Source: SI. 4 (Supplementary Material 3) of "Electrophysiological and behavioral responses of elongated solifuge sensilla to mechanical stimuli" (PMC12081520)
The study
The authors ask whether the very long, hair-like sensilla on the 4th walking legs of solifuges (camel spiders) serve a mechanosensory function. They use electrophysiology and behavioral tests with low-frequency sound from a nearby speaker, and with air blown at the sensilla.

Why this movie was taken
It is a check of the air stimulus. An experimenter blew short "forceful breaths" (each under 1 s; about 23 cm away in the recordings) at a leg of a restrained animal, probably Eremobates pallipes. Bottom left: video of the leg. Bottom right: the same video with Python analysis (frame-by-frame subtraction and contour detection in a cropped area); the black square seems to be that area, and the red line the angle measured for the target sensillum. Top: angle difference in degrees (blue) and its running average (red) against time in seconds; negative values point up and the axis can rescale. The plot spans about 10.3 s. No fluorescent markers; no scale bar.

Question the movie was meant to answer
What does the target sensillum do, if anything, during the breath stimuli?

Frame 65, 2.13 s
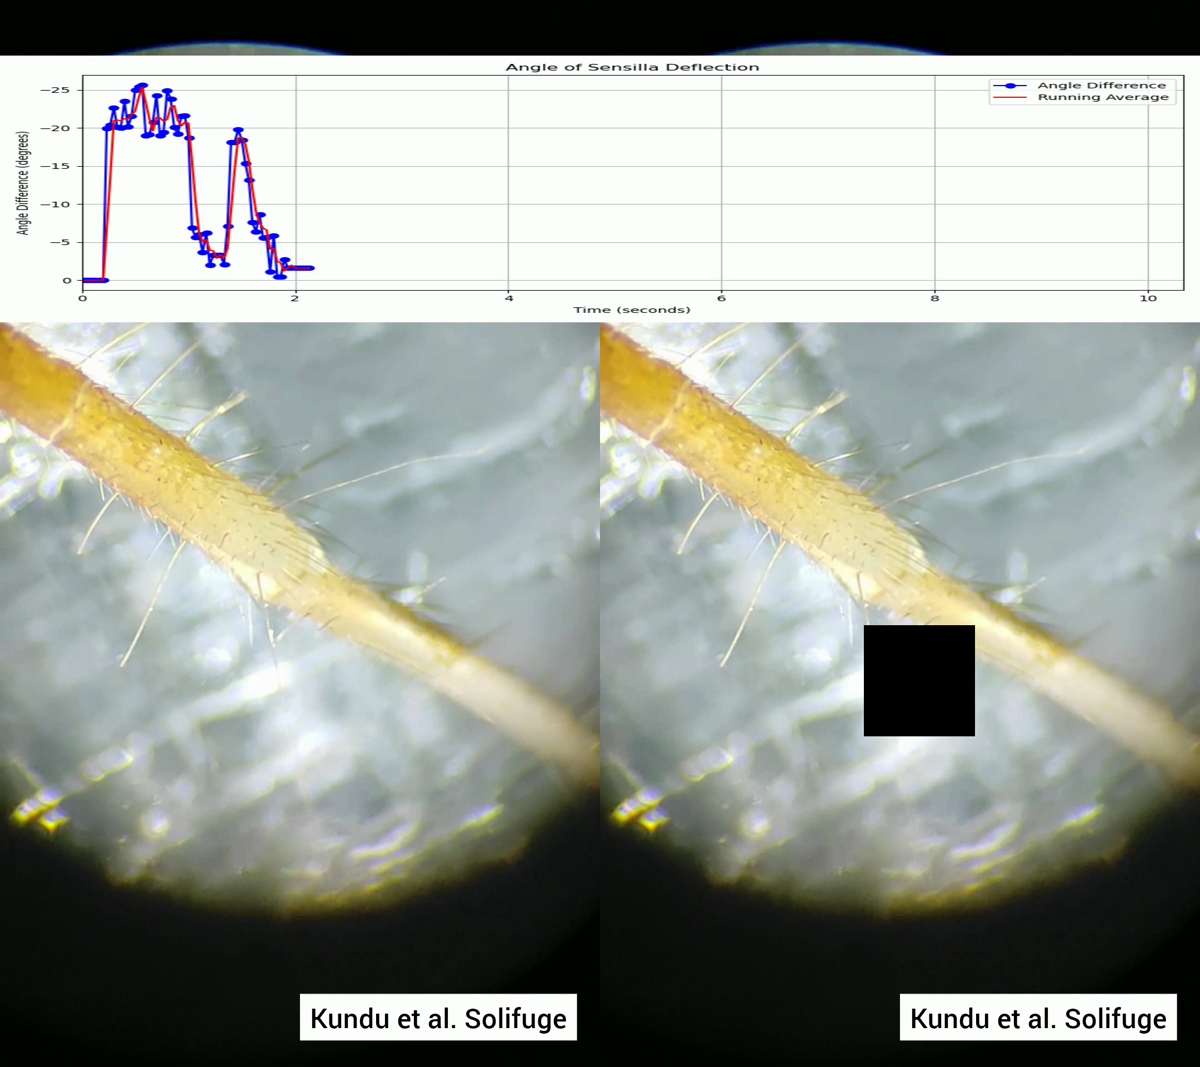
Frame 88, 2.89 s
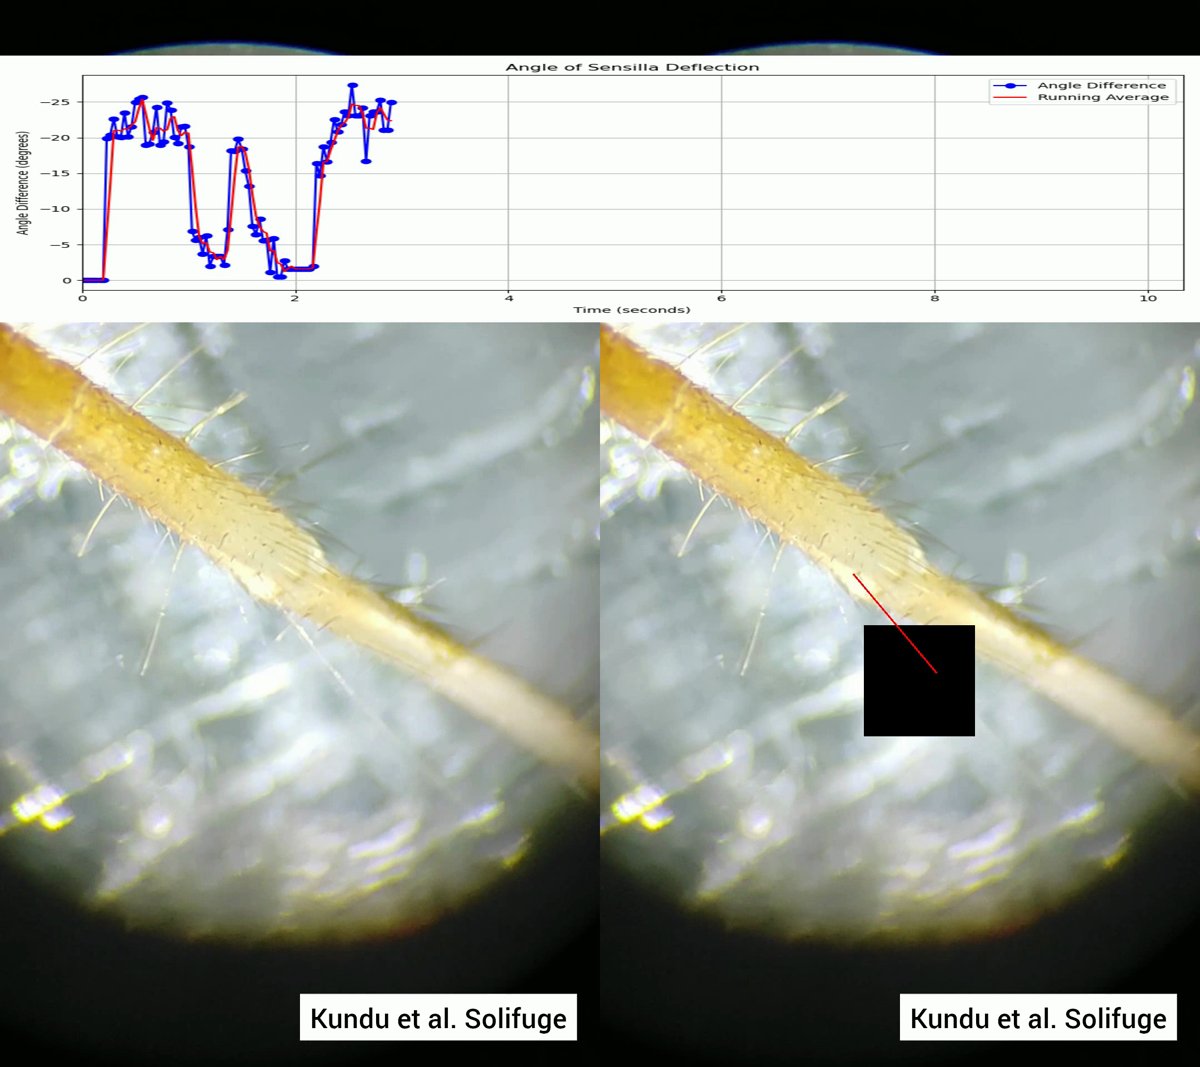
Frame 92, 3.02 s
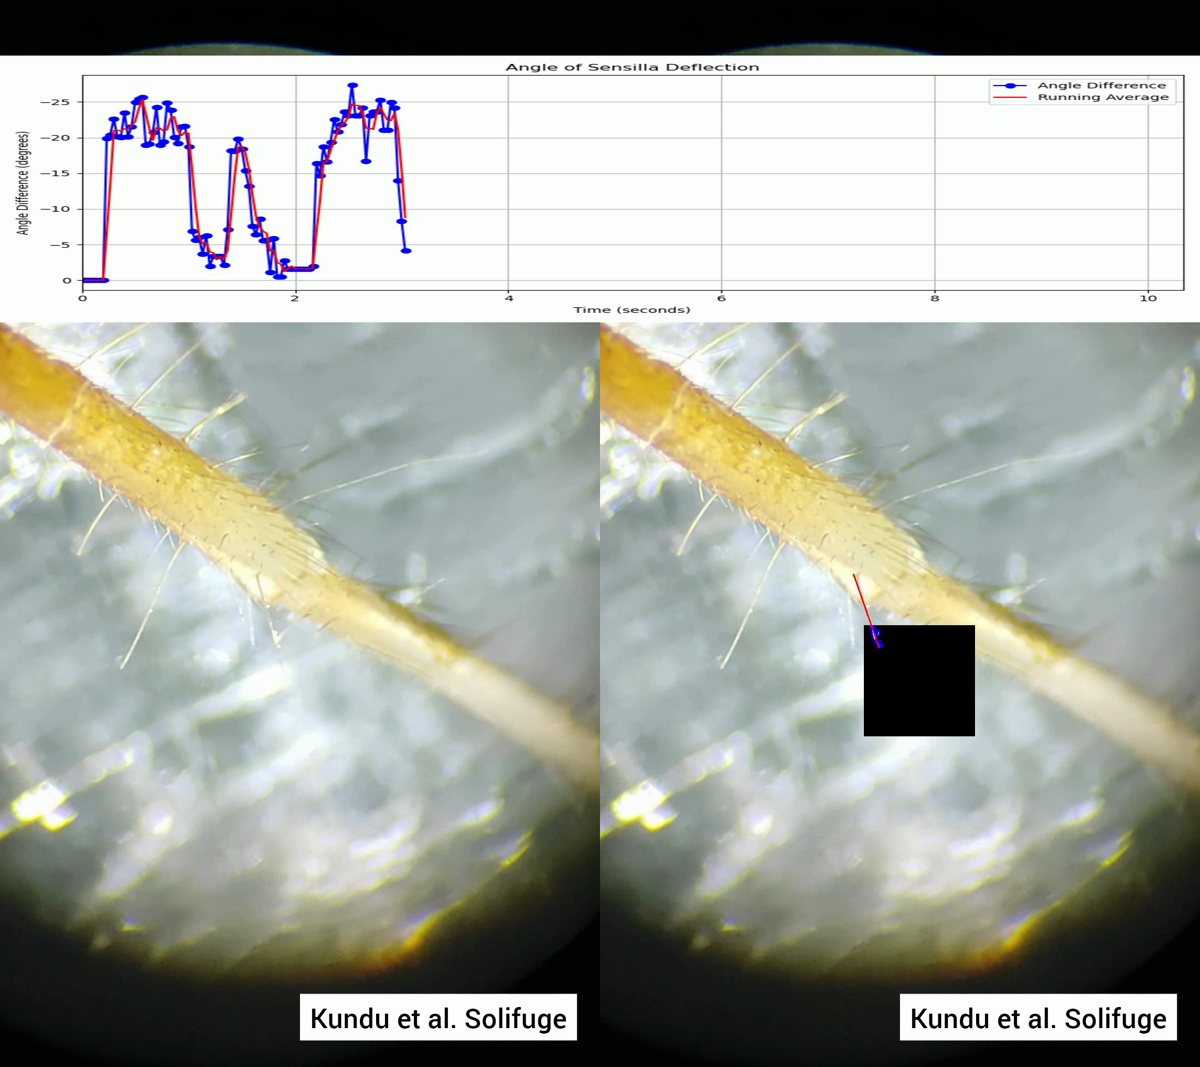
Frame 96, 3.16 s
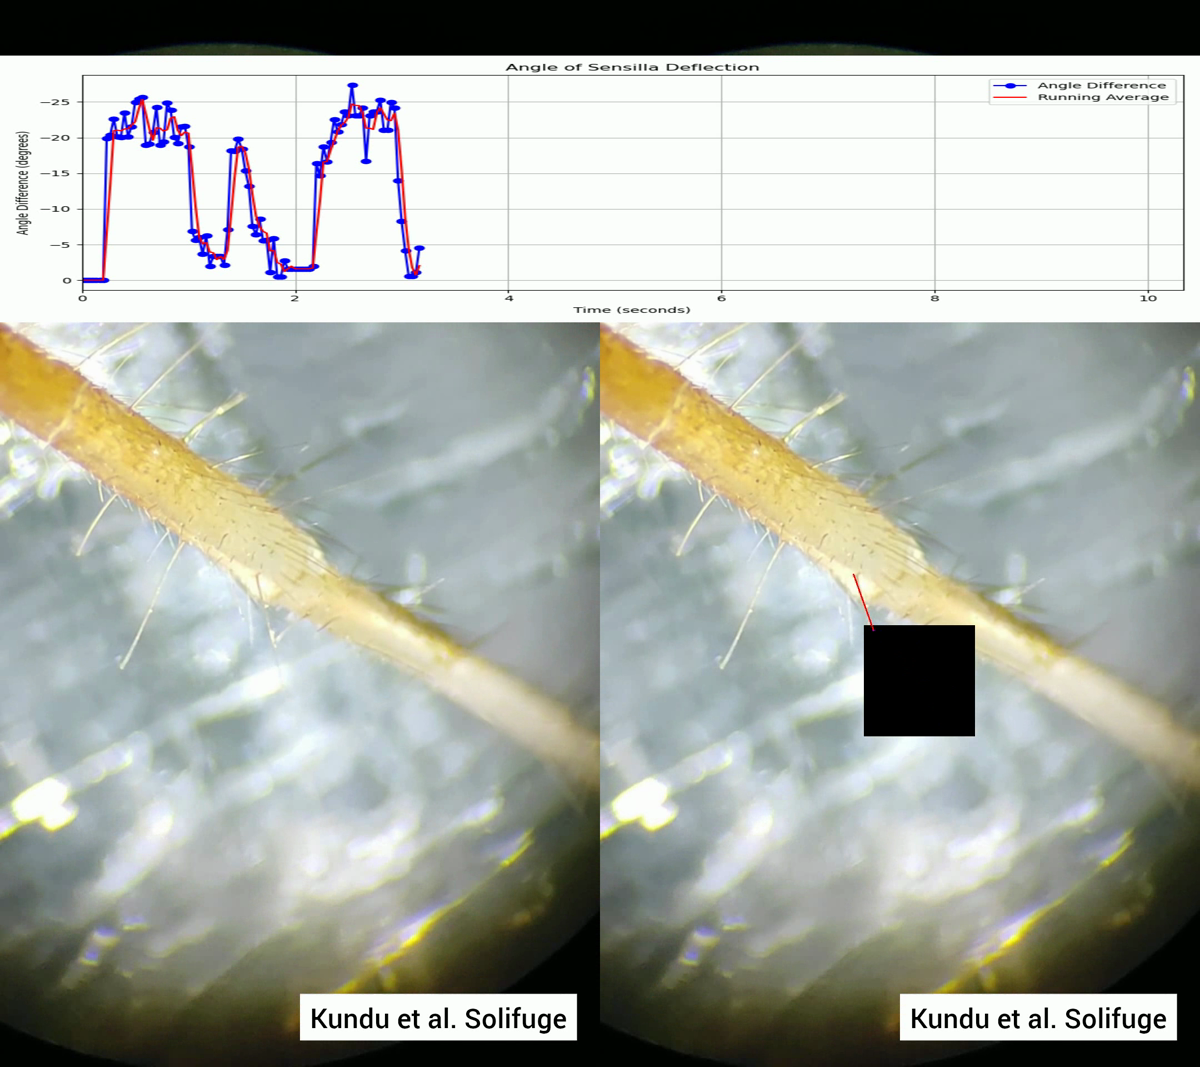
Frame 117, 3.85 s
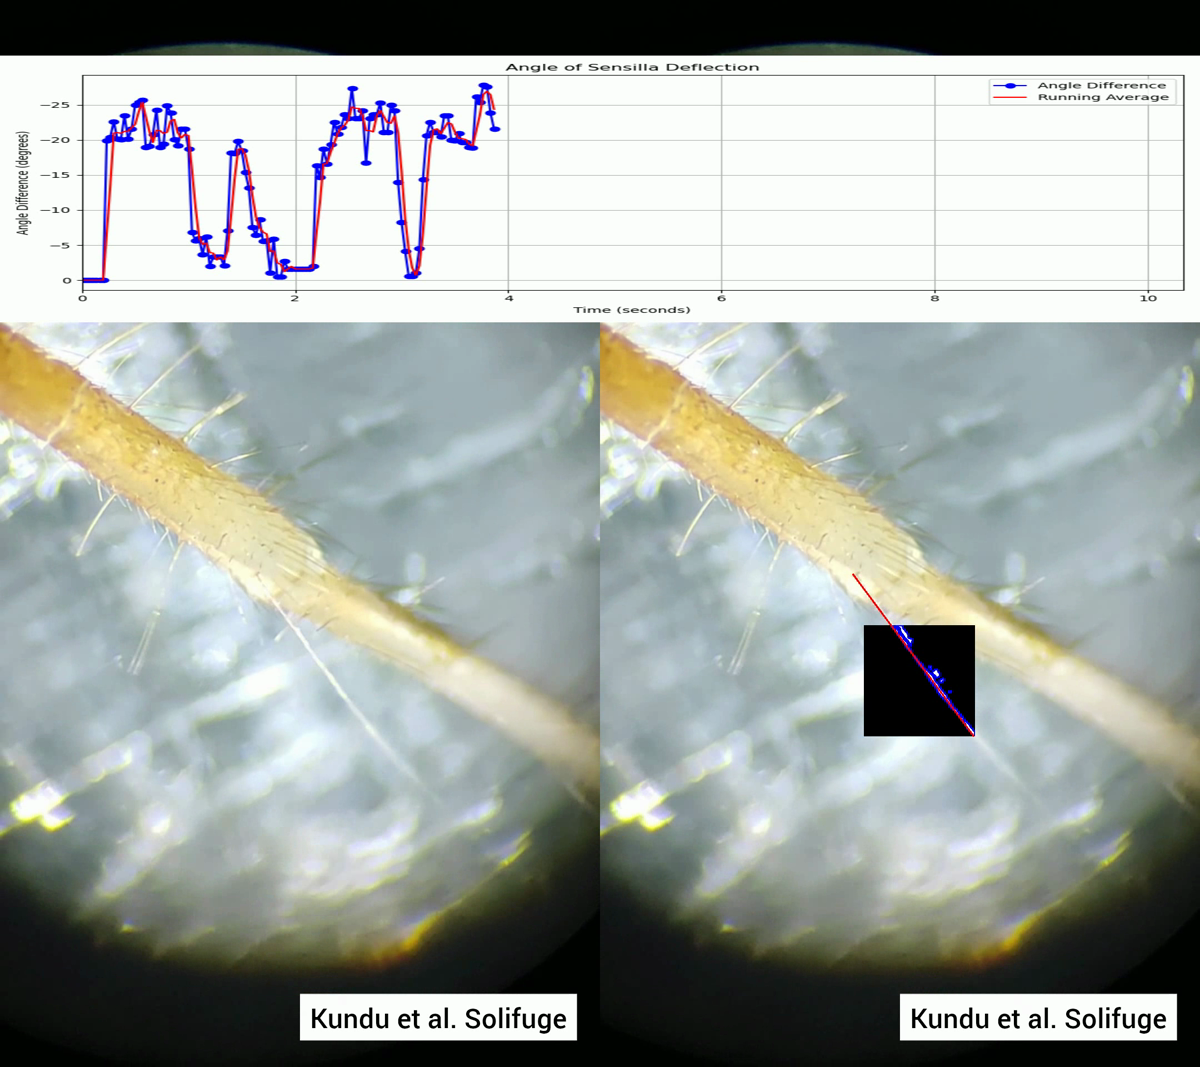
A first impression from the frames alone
A fine hair outside the analysis area seems to respond earlier, and to weaker air, than the target. Frames: at 3.16 s the fine shaft fades while the target is still within a few degrees of rest; by 3.22 s the target slants strongly. The notes record the fine shaft vanishing with every onset, once or twice a frame before the target's main swing. In the lull near 6.7 s it stays displaced while the target is almost back and the thick hair is nearly at rest. Inference: this hair may have a lower air-speed threshold and be a better candidate for weak airflow detection than the hair chosen for tracking. Blur or defocus from a tiny movement could hide so thin a shaft, so visibility is not calibrated sensitivity.

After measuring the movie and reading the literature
Second long hair sometimes moves slightly before target
When one camel spider's leg was blown on, a second thin hair across the leg really swung, and in 3 of 12 gusts it moved one or two video frames before the tracked hair, but 7 gusts moved both in the same frame and as the air died away the tracked hair stayed bent further, so the thin hair is not shown to be the more sensitive one.

One limit comes first: air speed was not measured at either hair, so no threshold can be read from this movie. It shows one leg of one animal, in one projection, at about 30 frames per second.

The thin shaft above the leg is a genuine long hair and it moves. After registering frames to the slowly drifting leg, I sampled intensity along its rest curve rotated about its base. At rest it is a bright line; in sustained breaths a dark line appears about 12 degrees away. Nearby bristles stay sharp. The vanishing is rotation with reversed contrast.

The cited moment holds. In frame 96 only a faint fine shaft is left while the target is within a degree of its previous angle; a frame later the target is at -15.5 degrees. The raw video of the same recording repeats this.

It is not a rule. Of 12 onsets, 7 are ties, 3 are clean fine-hair leads and 2 are ambiguous. No clear target-first onset was seen, but 3 of 3 gives p = 0.125. Part of the apparent lead is visibility: a one-degree shift more than halves the fine hair's rest signal and leaves 87% of the target's. The clean leads exceed that bias.

Is it more sensitive? The endings lean against it. When the target first falls to 25% of its plateau, the fine hair is at a smaller share of its own in 9 of 9 recoveries; at 10% one reverses. This could mean a less responsive fine hair in weak air or a slow target: the target's decay is slower than another hair's in 3 of 5 longer tails and faster in one. The lull near 6.7 s decides nothing. The fine hair is mostly a blur, and it leads or trails the target in share of plateau depending on whether rest is taken before or after. At equal target angle it is more displaced there than in tails, on four frames, which favours the first reader.

In 2 episodes the fine hair sits 1.1-1.7 degrees the opposite way. Local flow around the leg would explain this and occasional leads; that is inference.

The paper tracks only the target, to show that breaths deflect it. None of its four figures compares hairs; the SI. 5 plot could not be opened. It already says smaller sensilla move to sound when elongated ones do not, and crickets show known hair-to-hair differences. Real motion and an occasional lead are seen; greater sensitivity is not supported.

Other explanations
A. Lower air-speed threshold of the fine hair (first reader), about 15%. For: 3 clean leads, 0 clear target-first, higher lull share with one choice of rest. Against: 7 ties, smaller share of plateau in 9 of 9 recoveries at 25%, reversed displacement, lead not significant (p = 0.125). Out-of-plane rotation, unmeasured, could hide fine-hair motion, so not excluded.
B. Fine hair faster, target slower to move and recover, about 20%. For: leads plus earlier recovery; target decay slower than another hair in 3 of 5 tails. Against: ties at sharp onsets, reverse order in one tail, fine v target constants within error in 4 of 5; 33 ms sampling.
C. Visibility effect only, about 13%. For: the calibrated bias. Against: target unmoved at main 96, 231 and 330 in the raw movie.
D. Focus, codec or leg movement, about 2%. Against: deflected dark shaft tracked; leg drift is slow (about 17 px in 10 s) and registered; raw file gives the same frames.

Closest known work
Nearest: PMC12081520 (source, opened). Same: other leg hairs can move when the elongated ones do not. Differs: sound, smaller sensilla, no timing or angles in breaths. PMC3221685 (passages opened): in cricket cercal hairs length is a primary determinant of mechanical sensitivity, each hair has its own movement plane, and the body can redirect or obstruct flow. Same kind of hair-to-hair difference; other animal. PMC3154198 (passages opened): whip-spider trichobothria detect air movement; the passages read do not compare hairs. PMC7423416, PMC4553561, PMC8046691: search hits only, not opened. Left as new: only frame-scale timing of two hairs on one solifuge leg under breath; no such comparison turned up in 5 searches.

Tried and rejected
Disappearance as defocus: rejected, deflected dark shaft tracked. Leg drift: registered out. Codec or overlay fault: raw movie gives the same frames. Longer sampled fine shaft as sole cause of leads: with equal lengths the leads at main 96, 231 and 330 remain. Lull as evidence of sensitivity: sign changes with the chosen rest. Claim that all hairs share one decay constant: dropped, target slower in 3 of 5 tails. Decay-fit amplitudes (target 10.6-12.4, fine 1.0-2.9 deg): not used as proof, since those tails started where the fine hair was already visible near rest; replaced by the target-chosen reading in a check.

